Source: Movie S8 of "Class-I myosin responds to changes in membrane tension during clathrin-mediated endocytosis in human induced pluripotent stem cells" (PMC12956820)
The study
The authors use genome-edited human stem cells (WTC10 line), live imaging and super-resolution microscopy to ask what the class-I myosin Myosin1E does at endocytic sites when membrane tension is changed, for example by hypotonic medium, and when Myosin1E is knocked out.

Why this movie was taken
It is the isotonic reference (300 mOsm, no osmotic shock) for the osmotic shock experiments, in cells with normal Myosin1E. In the 300 mOsm condition, medium of the same osmolarity is added and imaging starts about 10 s later. Four panels, left to right: AP2-RFP (endocytic coat), Dnm2-GFP (dynamin2, the scission factor), ArpC3-JF635 (a subunit of the Arp2/3 complex, reporting branched actin), and the merge. Single channels are grey; in the merge AP2 is magenta, Dnm2 green, ArpC3 cyan. TIRF shows only the cell surface next to the glass. One frame per second, played at 10 per second; the printed clock runs from 00:00 to 05:00 (5 min). Scale bar 5 µm.

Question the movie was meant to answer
Where and when does ArpC3 appear relative to AP2 and Dnm2 spots in isotonic medium, and how do these signals behave over 5 min?

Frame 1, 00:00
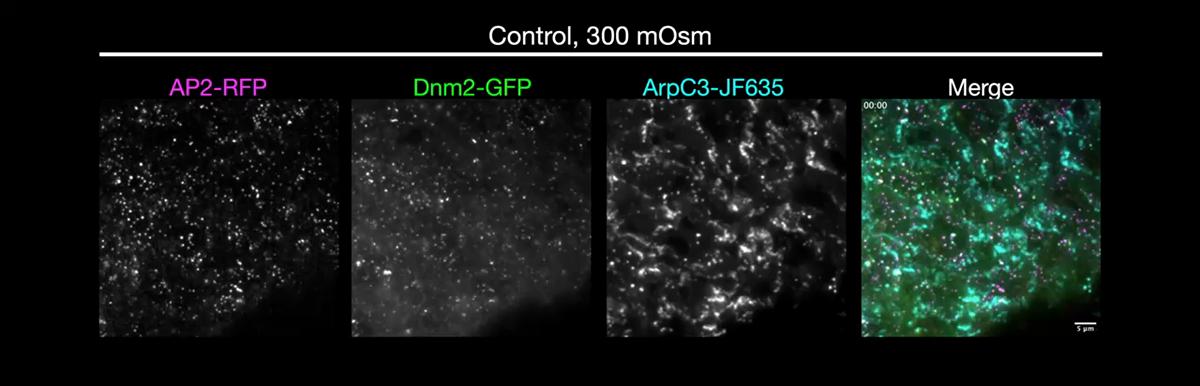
These stem cells are taking up membrane and cargo through clathrin-coated pits across the surface pressed against the glass. AP2 links cargo and PIP2-rich membrane to clathrin, so each AP2 spot marks a coat. From other work, dynamin2 arrives at low levels early and peaks as the neck narrows and is cut, while Arp2/3 nucleates branched actin, usually late, that helps pull the pit inward against membrane tension. Myosin1E, unlabelled here, links membrane to actin and may support that force. With osmolarity held at 300 mOsm, tension should stay near its resting level, giving the baseline against which hypotonic swelling is judged.

The system already looks like a mixed-age population: dense, diffraction-sized AP2 spots, some AP2-dominated and probably younger, others pale in the merge because Dnm2 has joined them. Dnm2 also forms a diffuse haze, probably a cytosolic and unclustered membrane pool. Most ArpC3 lies in ribbons and patches several times larger than a pit, so much branched actin here probably serves the wider cortex, protrusions or ruffles. Many coats lack obvious ArpC3, and only some spots overlap it; in such crowded actin, overlap alone cannot show recruitment. One frame gives no order of arrival. All signals fade at one corner, where the cells' adherent surface ends.

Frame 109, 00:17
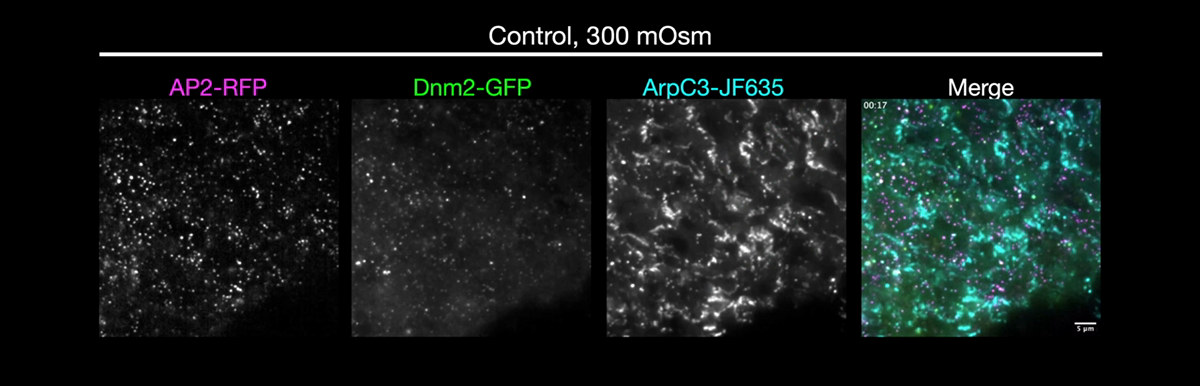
The coats barely turn over in these 17 s, while the branched actin around them is already being remodelled. Most of the brighter AP2 spots stay where they were, as expected if coats here live for tens of seconds to a minute or more, as in other studies of mammalian cells. The brightest Dnm2 spots also persist. The diffuse Dnm2 haze dims, and many faint spots with it; such a field-wide decline is more likely bleaching than a wave of scission, since AP2 shows no matching loss.

The ArpC3 ribbons keep their general positions but change shape. In one fan-shaped patch near the centre, a bright focus fades steadily, so branched actin there is probably disassembling, or that membrane is lifting away from the glass. Some small, isolated ArpC3 spots last the whole interval. Those could be endocytic actin, but persistence alone does not show it. No order of AP2, Dnm2 and ArpC3 arrival can be read yet.

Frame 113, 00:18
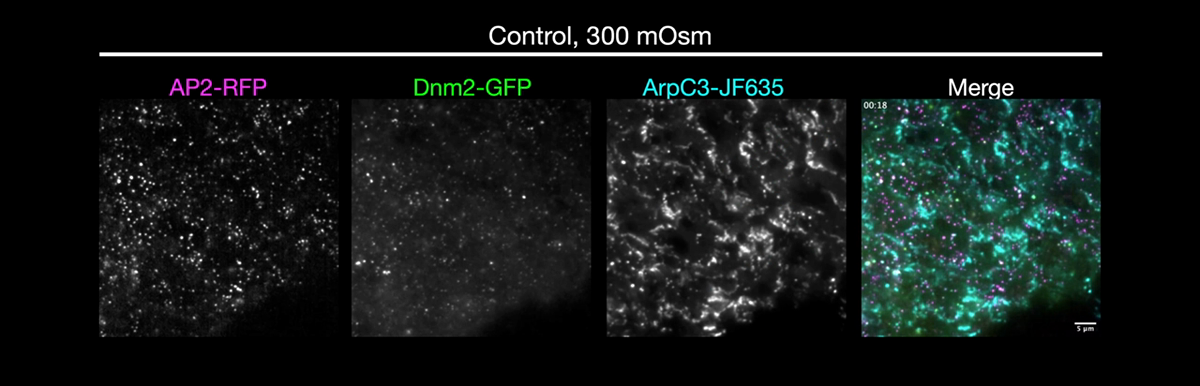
In this single second, the endocytic system and the branched actin around it show no clear change. The ArpC3 ribbons, the hook-shaped arcs and the fan-shaped patch near the centre keep their outlines, and the small isolated ArpC3 spots stay in place. Slight brightness differences among them are no larger than flicker. The bright Dnm2 spots persist too. The AP2 panel holds one exposure across this second, so coat stability has to be read from the merge, where the bright AP2 spots also stay. No coat can be said to have matured or been cut.

The branched networks therefore hold together from one second to the next, and the reshaping seen over the first 17 s was gradual, probably through continual Arp2/3 branching and debranching. In stem cells edited in the same way, ArpC3 usually rises together with the fast phase of dynamin recruitment late in a pit's life [PMC9217951], so the order should become readable where single pits are followed for tens of seconds. This interval alone does not show it.

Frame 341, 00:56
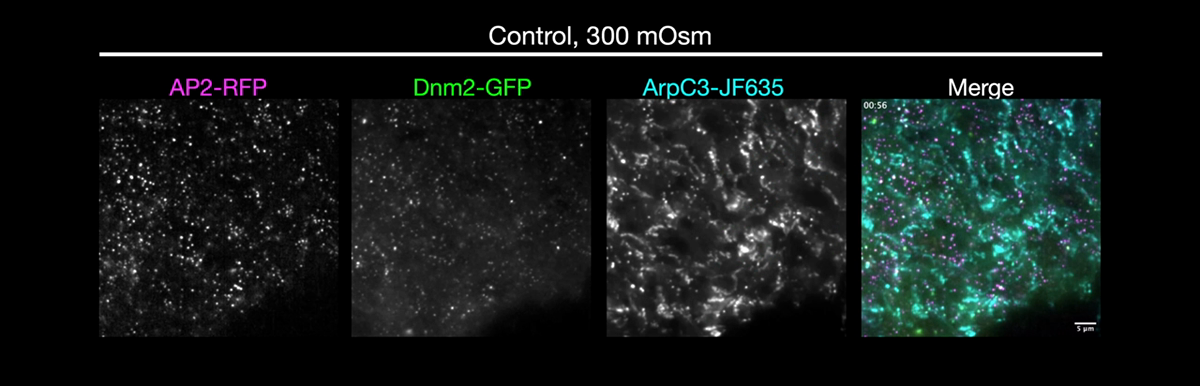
Over these 38 s single coats begin to complete dynamin cycles while the cells keep rebuilding their cortical branched actin. At one of a close AP2 pair, Dnm2 and a small ArpC3 spot strengthen together until about 00:38–00:44, and both are gone by about 00:53. That partner's AP2 weakens while the other stays, as expected if one coat of the pair finished. Near the cell margin another coat gains Dnm2 from about 00:45 and reaches its brightest at 00:56 as its AP2 begins to fade, without an ArpC3 spot of its own. Branched actin therefore seems to join some coats and not others.

The two brightest Dnm2 spots toward the lower left dim but remain, and they sit on strong ArpC3. Another strong Dnm2 spot builds in the upper left corner on a faint AP2 signal. Many bright AP2 spots persist, including the marginal cluster.

The curved ArpC3 ribbon at the upper right thins and dims, and the fan-shaped patch near the centre regains a bright lower edge from about 00:36. Arp2/3 has probably nucleated new branches there, though closer membrane contact with the glass could contribute. A compact ArpC3 spot with a short tail lasts throughout, longer than a typical endocytic burst, so it is probably cortical.

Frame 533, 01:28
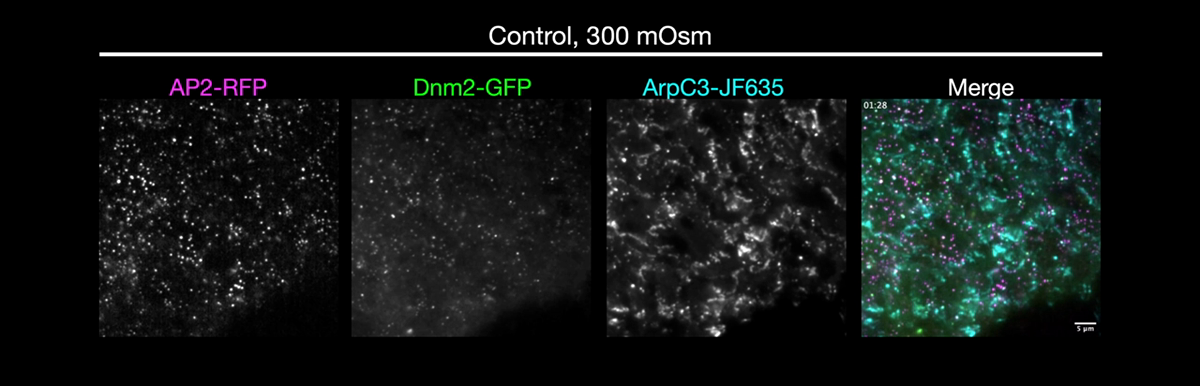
One coat near the cell margin completes what looks like a full pit cycle. Its Dnm2, at its peak at 00:56, falls by about 01:02, and its AP2 fades close to background by about 01:10, the matched loss expected after scission. No ArpC3 spot appears there, so this pit probably finished without much branched actin. The strong Dnm2 spot in the upper left corner is lost by about 01:13, and its faint AP2 is gone by about 01:27. Coats elsewhere turn over separately, with no field-wide wave; the marginal AP2 cluster persists.

An isolated ArpC3 spot near the margin emerges from about 00:56 and is near full strength by 01:28. Neither AP2 nor Dnm2 gathers on it at any time, so it is local Arp2/3 assembly away from any visible coat, not an endocytic burst.

The fan-shaped ArpC3 patch near the centre dims again and loses its bright lower edge, while the larger patch toward the margin resolves into an upper band and a growing compact lower focus. This mix suggests local Arp2/3 assembly and disassembly rather than a uniform response to the medium addition. The diffuse ArpC3 haze was momentarily raised at 00:56, so its drop since then does not report actin loss.

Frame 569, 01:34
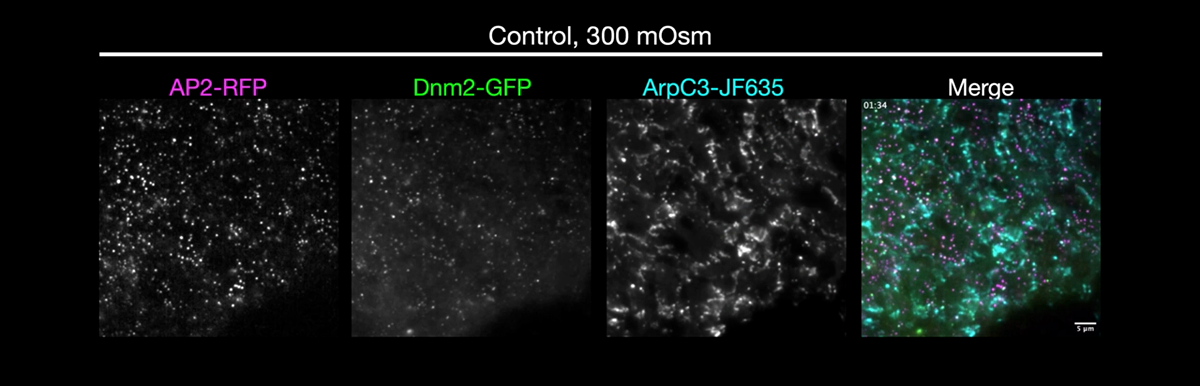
Over these 6 s the cells keep both their coats and their branched actin largely in place, with only slight reshaping inside the ArpC3 networks. The fan-shaped patch near the centre keeps its thin upper strand and does not recover its bright lower edge. The larger patch toward the margin keeps its upper mesh, and its compact lower focus goes on enlarging slightly. Arp2/3 branching probably outpaces debranching a little at that focus and is near balance elsewhere. The diffuse ArpC3 background rises and falls within single seconds, so such swings should not be read as actin turnover.

The isolated ArpC3 spot near the margin is at its brightest, with still no AP2 or Dnm2 on it, which supports a cortical focus rather than actin at a pit. The marginal AP2 cluster and most brighter Dnm2 spots also persist, so no scission event or recruitment order can be read in so short a time.

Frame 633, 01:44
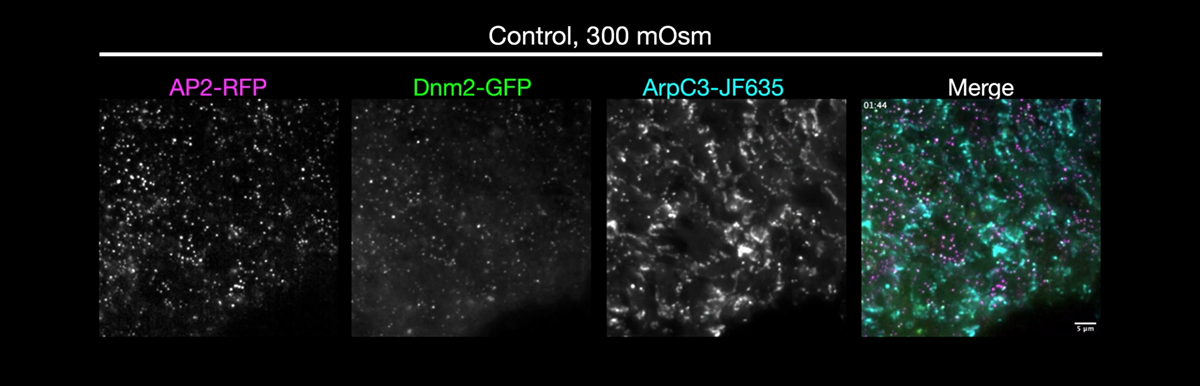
The cells enlarge one dense branched-actin focus over these 10 s and rearrange others. In the larger ArpC3 patch toward the margin, the compact lower focus spreads from about 4.8 to 5.4 µm² while the mesh above it stays, so Arp2/3 nucleation there probably outpaces debranching. In the fan-shaped patch near the centre, the thin upper strand shortens and blurs while signal gathers in a small lower focus. Branches are probably being lost along the strand and added or retained below, though membrane movement relative to the glass could also contribute.

The isolated ArpC3 spot near the margin is still present and still carries no AP2 or Dnm2, so it remains cortical actin without a visible coat. In an actin-poor area a lone AP2 spot gains Dnm2 toward 01:44, with no ArpC3 rise clearly on it, and is a coat to follow. The marginal AP2 cluster persists, and no matched loss is complete yet.

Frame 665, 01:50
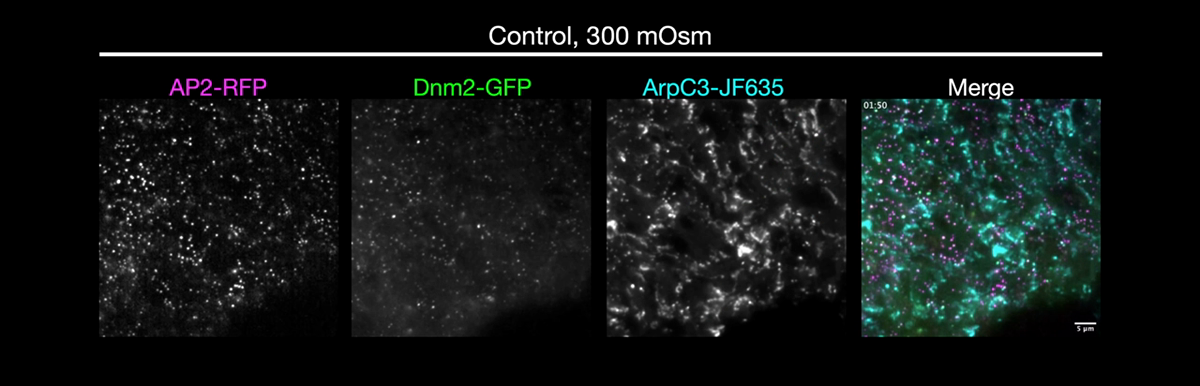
Dynamin peaks at a coat that shows little branched actin of its own, while the wider system stays near steady state. The lone AP2 spot in the actin-poor area reaches its highest Dnm2 at about 01:48 and starts to lose it by 01:50, with AP2 unchanged. A dynamin peak marks the likely time of scission, but the coat has not left, so it cannot yet be called cut. The nearest clear ArpC3 spot stands beside it rather than on it.

The fan-shaped ArpC3 patch keeps its shortened upper strand and small lower focus. The compact focus of the larger patch grows slightly further, to nearly 6 µm², so net Arp2/3 assembly there continues. The diffuse ArpC3 signal shows no lasting change.

Most AP2 spots persist, including the marginal cluster. Early in this recording more than nine in ten AP2 spots were still present after 12 s, so few should finish in 6 s and this quiet does not mean endocytosis is stalled. The isolated ArpC3 spot near the margin remains without AP2 or Dnm2.

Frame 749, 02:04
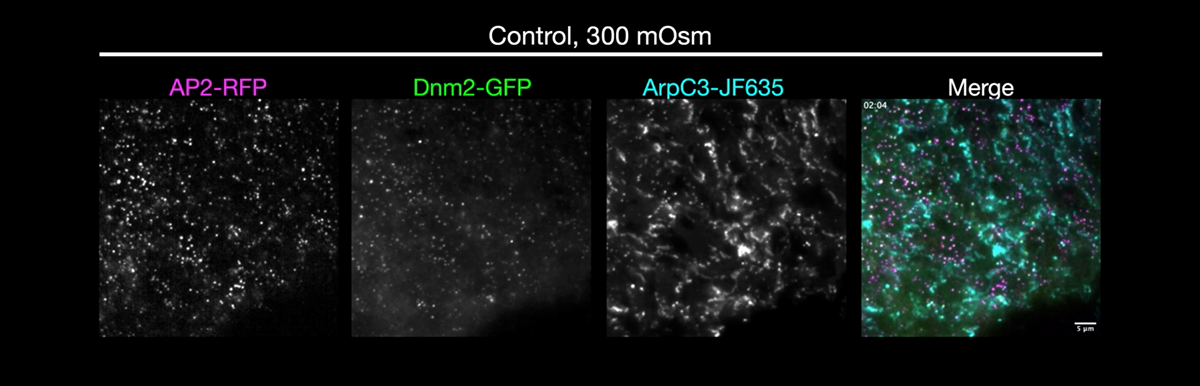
Two coats lose AP2 after dynamin, while the cells redistribute their cortical branched actin. Toward the left, one of the strongest Dnm2 spots, with a compact ArpC3 spot on it, drops from about 01:55 and is gone by about 02:01, and the AP2 there disappears over the same seconds. That matched loss fits scission. The ArpC3 outlasts both and stretches into a short bar, so branched actin can remain after dynamin and coat have left. The lone coat whose Dnm2 peaked at about 01:48 has also lost most of its AP2 by 02:04, well after its dynamin.

In the larger ArpC3 patch toward the margin the upper mesh thins while the compact lower focus persists, and near the hook-shaped arc a second curved strand strengthens from about 01:56 as the arc fades. Arp2/3 is probably nucleating branches at new sites as older ones disassemble, though ruffling membrane could shift the signal too. The brief rise in diffuse ArpC3 at 02:02 does not report assembly. Most other AP2 spots, including the marginal cluster, persist.

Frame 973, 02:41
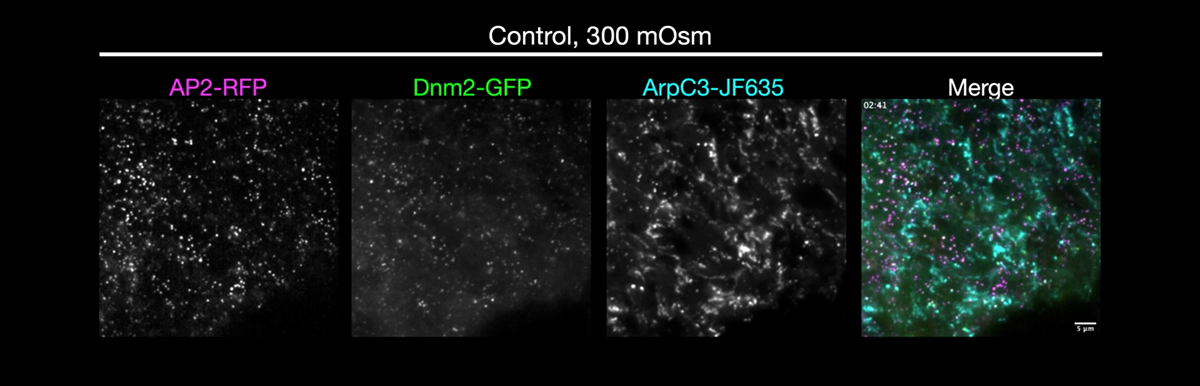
Branched actin builds on coats that were already there. Just left of the ribbon above the centre, an established AP2 spot gains ArpC3 steadily from about 02:08, and ArpC3 roughly doubles again between about 02:20 and 02:41 while Dnm2 stays low. Here branched actin follows AP2 and comes before any strong dynamin rise. The bright ArpC3 spot next to it has no AP2, so that neighbour is probably cortical. Between the marginal AP2 cluster and the cell edge, a second established coat gains Dnm2 and a small adjoining ArpC3 spot together from about 02:31–02:34, the near-simultaneous arrival expected late in pit maturation.

The compact lower focus of the larger ArpC3 patch shrinks slowly from about 5.9 to 4.6 µm² and its lower tail narrows, but it stays one dense body. Debranching probably outpaces Arp2/3 nucleation slightly there, although membrane lifting could contribute. The ribbon brightens until about 02:22 and then thins, losing its lower tail. This remains local turnover, and the marginal AP2 cluster persists.

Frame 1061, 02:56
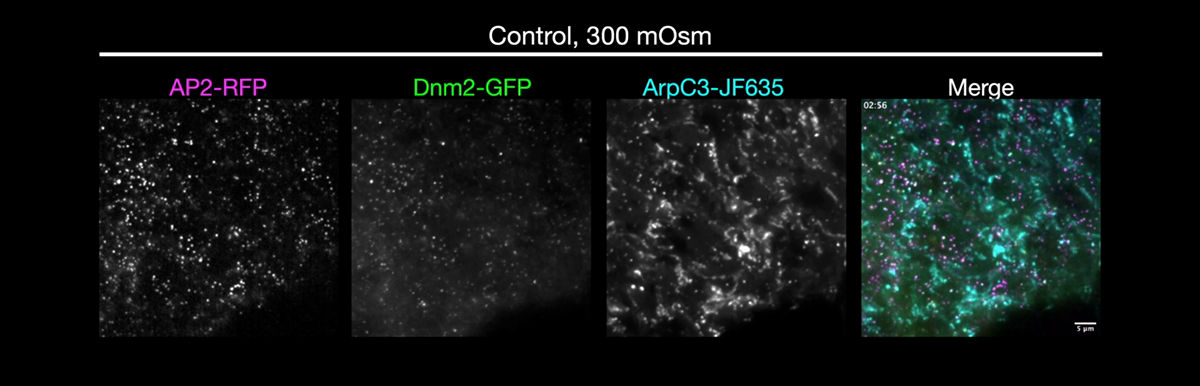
Dynamin now rises on coats that already carry branched actin. At the coat just left of the ribbon, Dnm2 climbs about fourfold between 02:41 and 02:56, roughly 20–30 s after the main ArpC3 rise, with AP2 still strong. The order there is AP2, then ArpC3, then Dnm2. Between the marginal AP2 cluster and the cell edge, the second coat reaches its Dnm2 peak at about 02:46, and its adjoining ArpC3 spot peaks a few seconds later, by about 02:52–02:56. AP2 has begun to fall there by 02:56 and Dnm2 is also weakening. That fits a pit being cut with actin still assembled beside it.

The larger ArpC3 patch keeps its compact lower focus at nearly constant size, so its slow shrinkage has stopped and Arp2/3 branching and debranching are probably in balance again. The fan-shaped patch near the centre gains a brighter lower focus, probably through new nucleation, though closer membrane contact would look similar. The ribbon continues to thin.

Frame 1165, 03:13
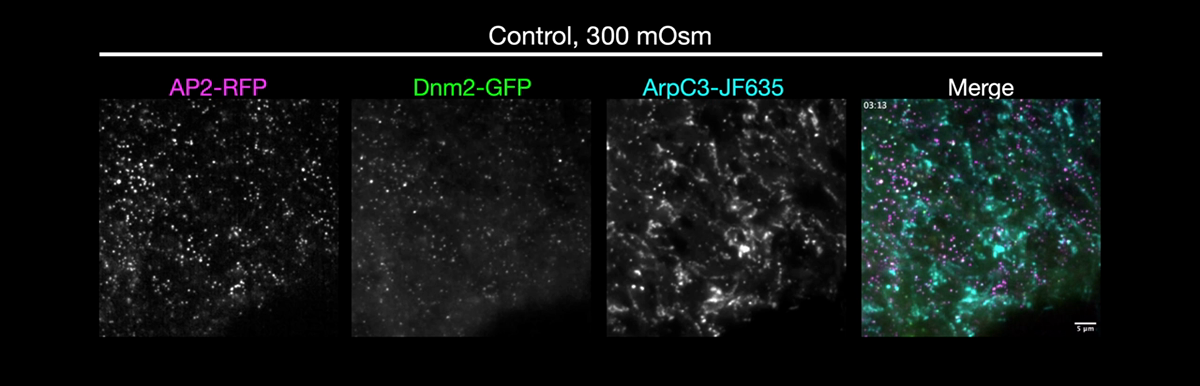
Dynamin peaks and leaves one coat while building on a neighbour. At the coat just left of the ribbon, Dnm2 is highest at about 03:00–03:04 and has fallen to about half by 03:12. AP2 there does not weaken, so either dynamin dispersed without scission or one pit budded from a larger coat that remained. ArpC3 declines only slightly, so branched actin lingers after the dynamin peak. Further left, in the dense AP2-rich group, another coat doubles its Dnm2 between 02:56 and 03:13 as ArpC3 more than doubles beside it, with AP2 steady; dynamin and branched actin build together there. The coat between the marginal AP2 cluster and the edge loses AP2, Dnm2 and its ArpC3 spot by about 03:06–03:10, completing the sequence expected of scission.

Cortical Arp2/3 networks are remodelled only locally. The large patch keeps its compact body and the ribbon thins. Below the ribbon, an isolated ArpC3 dot on a faint AP2 spot brightens until about 03:04, then dims as that AP2 fades, and could be a small endocytic site with little dynamin by then.

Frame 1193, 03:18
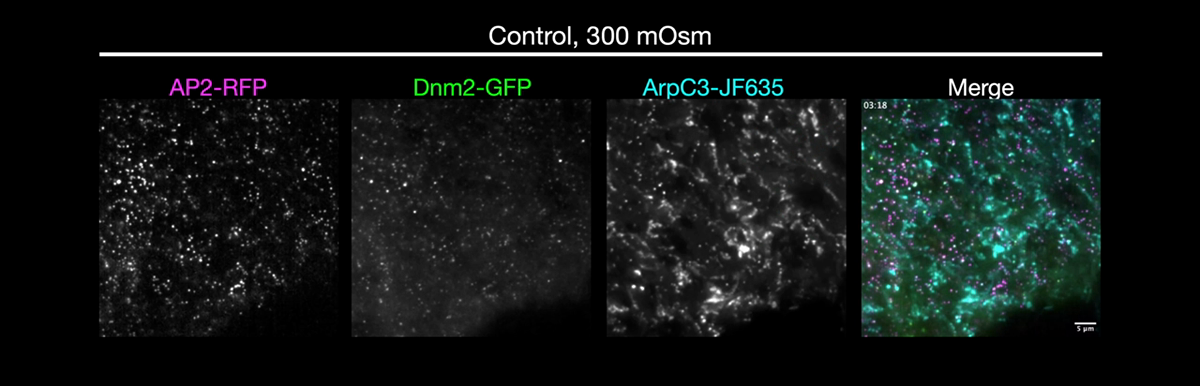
The cells hold both coats and cortical branched actin nearly steady over these 5 s. The large ArpC3 patch keeps its compact body and the mesh above it, and the fan-shaped patch and ribbon keep their outlines. Arp2/3 turnover inside them is probably continuing, but balanced turnover would leave no visible trace. The ArpC3 haze rises at about 03:14 and falls within a second or two without any structural change, so it does not report assembly.

Most AP2 spots, including the marginal cluster, persist. In the AP2-rich group, the coat that gained dynamin and branched actin together holds both near their highest level, with AP2 still present, so it is probably in a late stage and not yet cut. A Dnm2-rich spot on the right side of the field, with little AP2 of its own and a stronger AP2 spot beside it, also lasts throughout. It could be a late coat that has lost most of its AP2, or a dynamin cluster without a coat; with no disappearance seen, scission cannot be claimed.

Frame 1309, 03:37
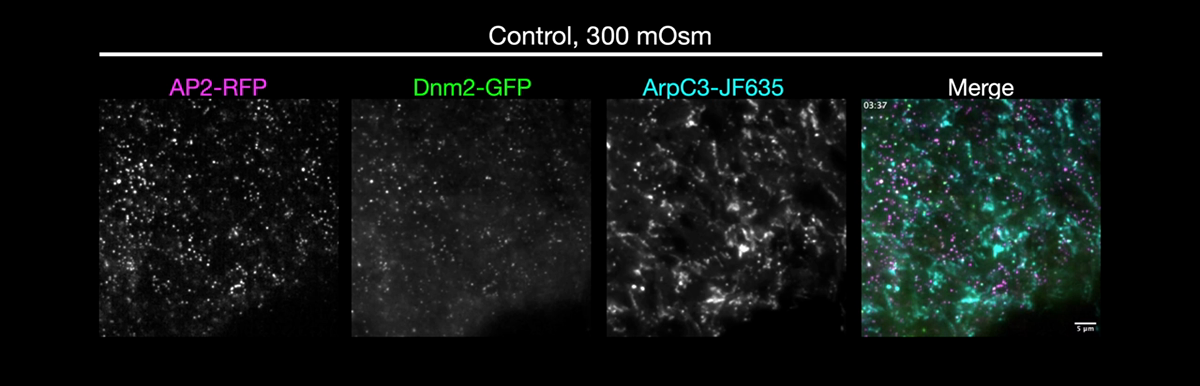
Dynamin leaves several sites, mostly without a matching loss of coat. On the right side of the field, the Dnm2-rich spot holds its level until about 03:24 and is then lost by about 03:32. The small ArpC3 signal at it does not change before, during or after, so no actin burst is tied to that loss. A stronger ArpC3 signal builds between about 03:12 and 03:24 on the neighbouring AP2 spot, before dynamin leaves, and that neighbour then gains a little Dnm2; these are probably two separate sites. The spot nearest the cell's right side loses its Dnm2 by about 03:30 while its AP2 stays. In the AP2-rich group, the coat with high Dnm2 and ArpC3 loses most of its Dnm2 by about 03:32 but keeps AP2 and ArpC3, so branched actin again outlasts dynamin.

The cortical networks turn over only locally. The large ArpC3 patch keeps its compact body as its upper mesh opens into a clearer ring, and the fan-shaped patch above and left of it brightens into a compact cap, probably through new Arp2/3 nucleation. The marginal AP2 cluster persists.

